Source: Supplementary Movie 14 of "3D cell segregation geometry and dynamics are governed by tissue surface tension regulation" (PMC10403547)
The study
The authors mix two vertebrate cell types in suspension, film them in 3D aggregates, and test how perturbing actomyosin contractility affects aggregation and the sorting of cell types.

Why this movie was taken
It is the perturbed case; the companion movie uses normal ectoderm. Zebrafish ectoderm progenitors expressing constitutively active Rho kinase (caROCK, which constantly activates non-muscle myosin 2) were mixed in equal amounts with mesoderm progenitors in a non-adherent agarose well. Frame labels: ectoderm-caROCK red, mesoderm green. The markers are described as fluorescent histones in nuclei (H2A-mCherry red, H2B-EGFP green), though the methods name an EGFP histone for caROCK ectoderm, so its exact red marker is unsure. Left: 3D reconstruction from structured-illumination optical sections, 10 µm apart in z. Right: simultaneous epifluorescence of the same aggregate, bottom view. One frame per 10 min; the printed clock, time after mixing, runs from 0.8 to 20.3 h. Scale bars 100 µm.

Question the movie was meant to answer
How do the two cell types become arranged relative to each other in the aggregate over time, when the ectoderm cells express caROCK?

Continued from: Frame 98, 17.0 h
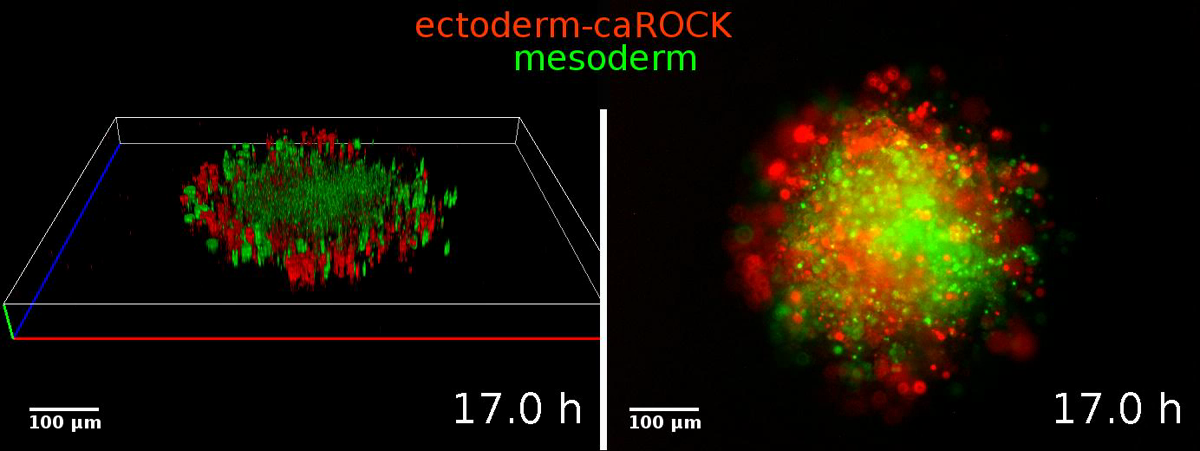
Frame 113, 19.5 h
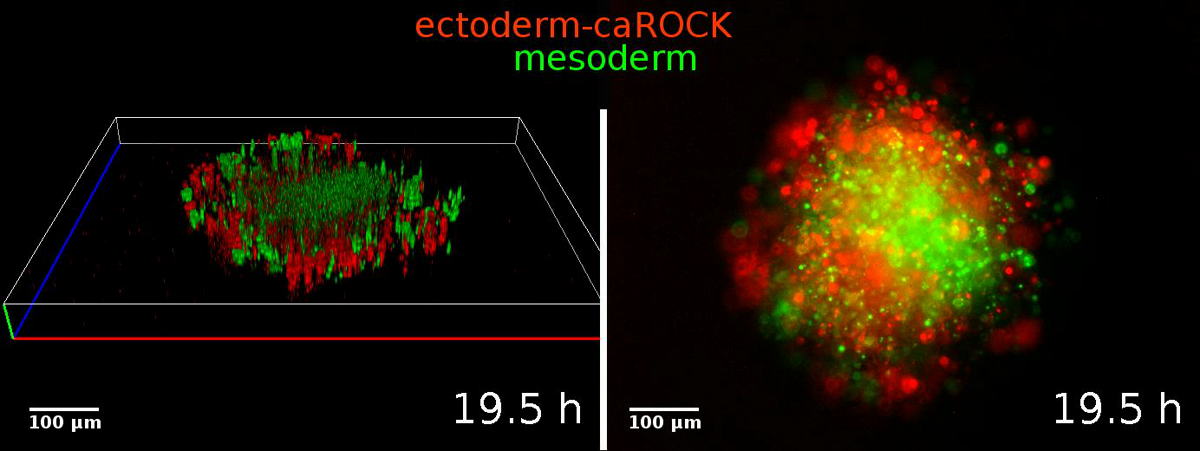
The two tissues stay separated locally, but the aggregate as a whole is not moving toward a complete ectoderm envelope. Its width grows by only about 3%. The ectoderm patch beside the brightest mesoderm persists and strengthens by less than a tenth, from about 18.3 h, so the retained ectoderm cells hold together there without gaining much ground.

In the reconstruction, the mesoderm core loses ground from about 17.5 h: its nuclei cover about three-quarters of the central region before then and about 60% afterwards, while ectoderm signal there nearly doubles and fills a band between core and near flank. The shift holds to 19.5 h, so retained ectoderm may be gathering at that depth, though weaker rendering of deep nuclei could contribute.

At the rim, the lower of the two round ectoderm bodies fades between about 17.3 and 18.2 h, by leaving focus, detaching or dying. The upper one touches a smaller round neighbour and looks elongated until about 19.2 h, then shows separate bodies again by 19.5 h, consistent with tense cells that meet without spreading a lasting contact. Mesoderm still interrupts the border. The reversal remains partial, with ectoderm enriched outside but some apparently trapped within, probably because neighbour exchange is slow.

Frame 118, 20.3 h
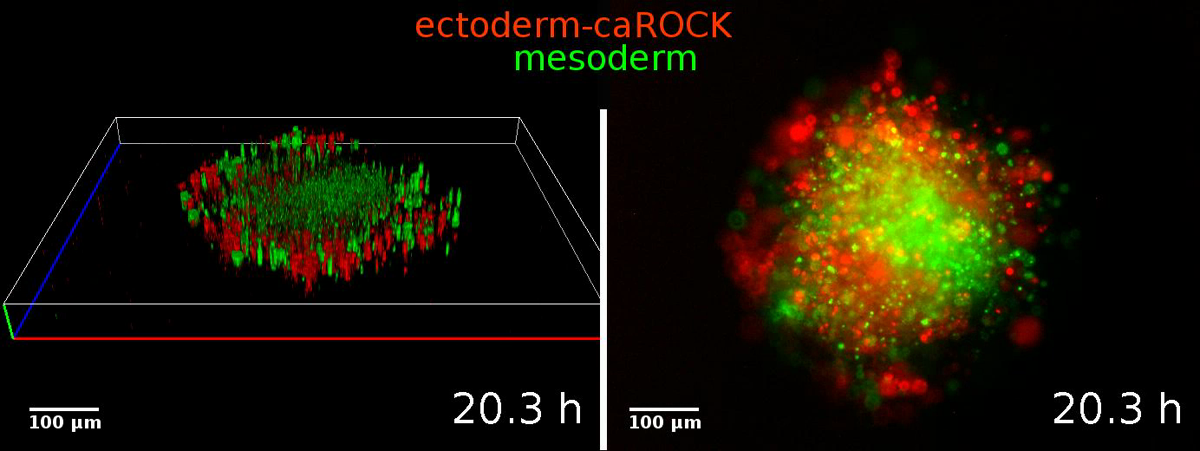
The aggregate ends in a nearly arrested, partly reversed arrangement: mesoderm holds the centre, and ectoderm-caROCK cells are enriched but discontinuous around it. Over these 50 minutes its width barely changes, the mesoderm stays densest on one side of the core, and the ectoderm patch beside it persists. That persistence supports local gathering of retained ectoderm, though its depth remains unknown.

The clearest local change is outside the rim, where two touching ectoderm bodies become one between 19.5 and 19.7 h. About half of their signal goes at once and the remaining round body keeps its place, so the other probably detached, left focus or died instead of merging with it. A weak contact would allow such a loss.

In the reconstruction, the reduced mesoderm core of 19.5 h persists to 20.2 h and stands out more strongly only in the last frame, too briefly to count as a recovery. Mesoderm still interrupts the outer ring. Extra contractility therefore did not internalize the ectoderm here; more probably, it limits contact spreading and slows neighbour exchange, leaving many of these cells outside. Tension and contacts were not measured in this movie.

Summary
In earlier progenitor work, cadherins held contacts while cortical myosin 2 tension set how far they spread, and mesoderm came to surround ectoderm in vitro (PMC5450835). Here, caROCK should raise tension in the ectoderm alone. Ectoderm-caROCK clumps are present from the first frame, the largest over 100 µm long at the rim. The aggregate compacts at about 5% per hour to 6 h and is smallest, about 410 µm across, near 8.8 h. The clumps never move inward to form a core. From about 6 h they loosen or flatten into round cells along the edge, while mesoderm withdraws from the rim and gathers centrally, clearly by 8.3 h. By 12.0 h mesoderm dominates the middle, with ectoderm enriched but interrupted around it. From about 12.5 to 16 h the tissues also separate side by side inside, leaving an ectoderm patch next to the brightest mesoderm. Little changes afterwards, though the core shows more ectoderm from about 17.5 h. High tension probably keeps ectoderm contacts small and slows neighbour exchange, but neither was measured.

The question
The movie answers this partly. The cells go from intermingled with ectoderm clumps (0.8-4.0 h) to a mesoderm-rich centre with ectoderm-caROCK enriched at the periphery (8.3 h, clearer at 12.0 h and retained at 20.3 h). This is opposite to the companion aggregate (Supplementary Movie 13), where normal ectoderm forms the core by about 10-12 h with mesoderm outside. There the ectoderm leaves the rim while mesoderm's radial distribution changes less; here mesoderm leaves it while ectoderm's barely changes. The reversal is incomplete: mesoderm still interrupts the outer ring, and ectoderm signal overlaps the core. The reconstruction shows the arrangement best, although its deep core is grainy, and epifluorescence mixes depths. If caROCK ectoderm carries an EGFP histone, some apparent mesoderm could be ectoderm. One aggregate of each kind cannot show how reproducible this is, or which effect of ROCK causes it.

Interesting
1. Ectoderm-caROCK cells are clumped from the start, whereas normal ectoderm in the companion begins mostly as scattered single cells; the largest clump later loosens (4.0 versus 14.5 h). Tension may gradually overcome cadherin contacts. Alternatively, these cells may become blebbing and mobile, as progenitors with constitutively active RhoA do (PMC4328143). I am moderately sure of the loosening, less of the cause; focus contributes. Imaging cadherin and cortical myosin in ectoderm-caROCK cell pairs over hours, with and without a ROCK inhibitor, would test it.

2. The aggregate compacts less than the companion: about 30% of its diameter by 8.8 h against about 43%. Stiff, round ectoderm may resist packing, or loose cells outside may add width. Slight re-expansion follows in both aggregates, so it is not special to caROCK. I am fairly sure of the sizes, unsure why. Side-view light-sheet imaging with single-cell tracking, in several aggregates of matched cell number, would distinguish these.

3. Tiny bright specks appear in the mesoderm marker near the edge from about 6.5 h, and some later specks carry both markers. They could be nuclear fragments, some engulfed by neighbours, so death could shape the pattern too. In apoptosis elsewhere, caspase cleavage makes ROCK1 active and drives contraction and blebbing (PMC11139034), so caROCK might make living cells look or behave like dying ones. My confidence is low, because overlap in depth could mimic double labelling. Caspase reporters, confocal sections and caspase inhibition would test it.

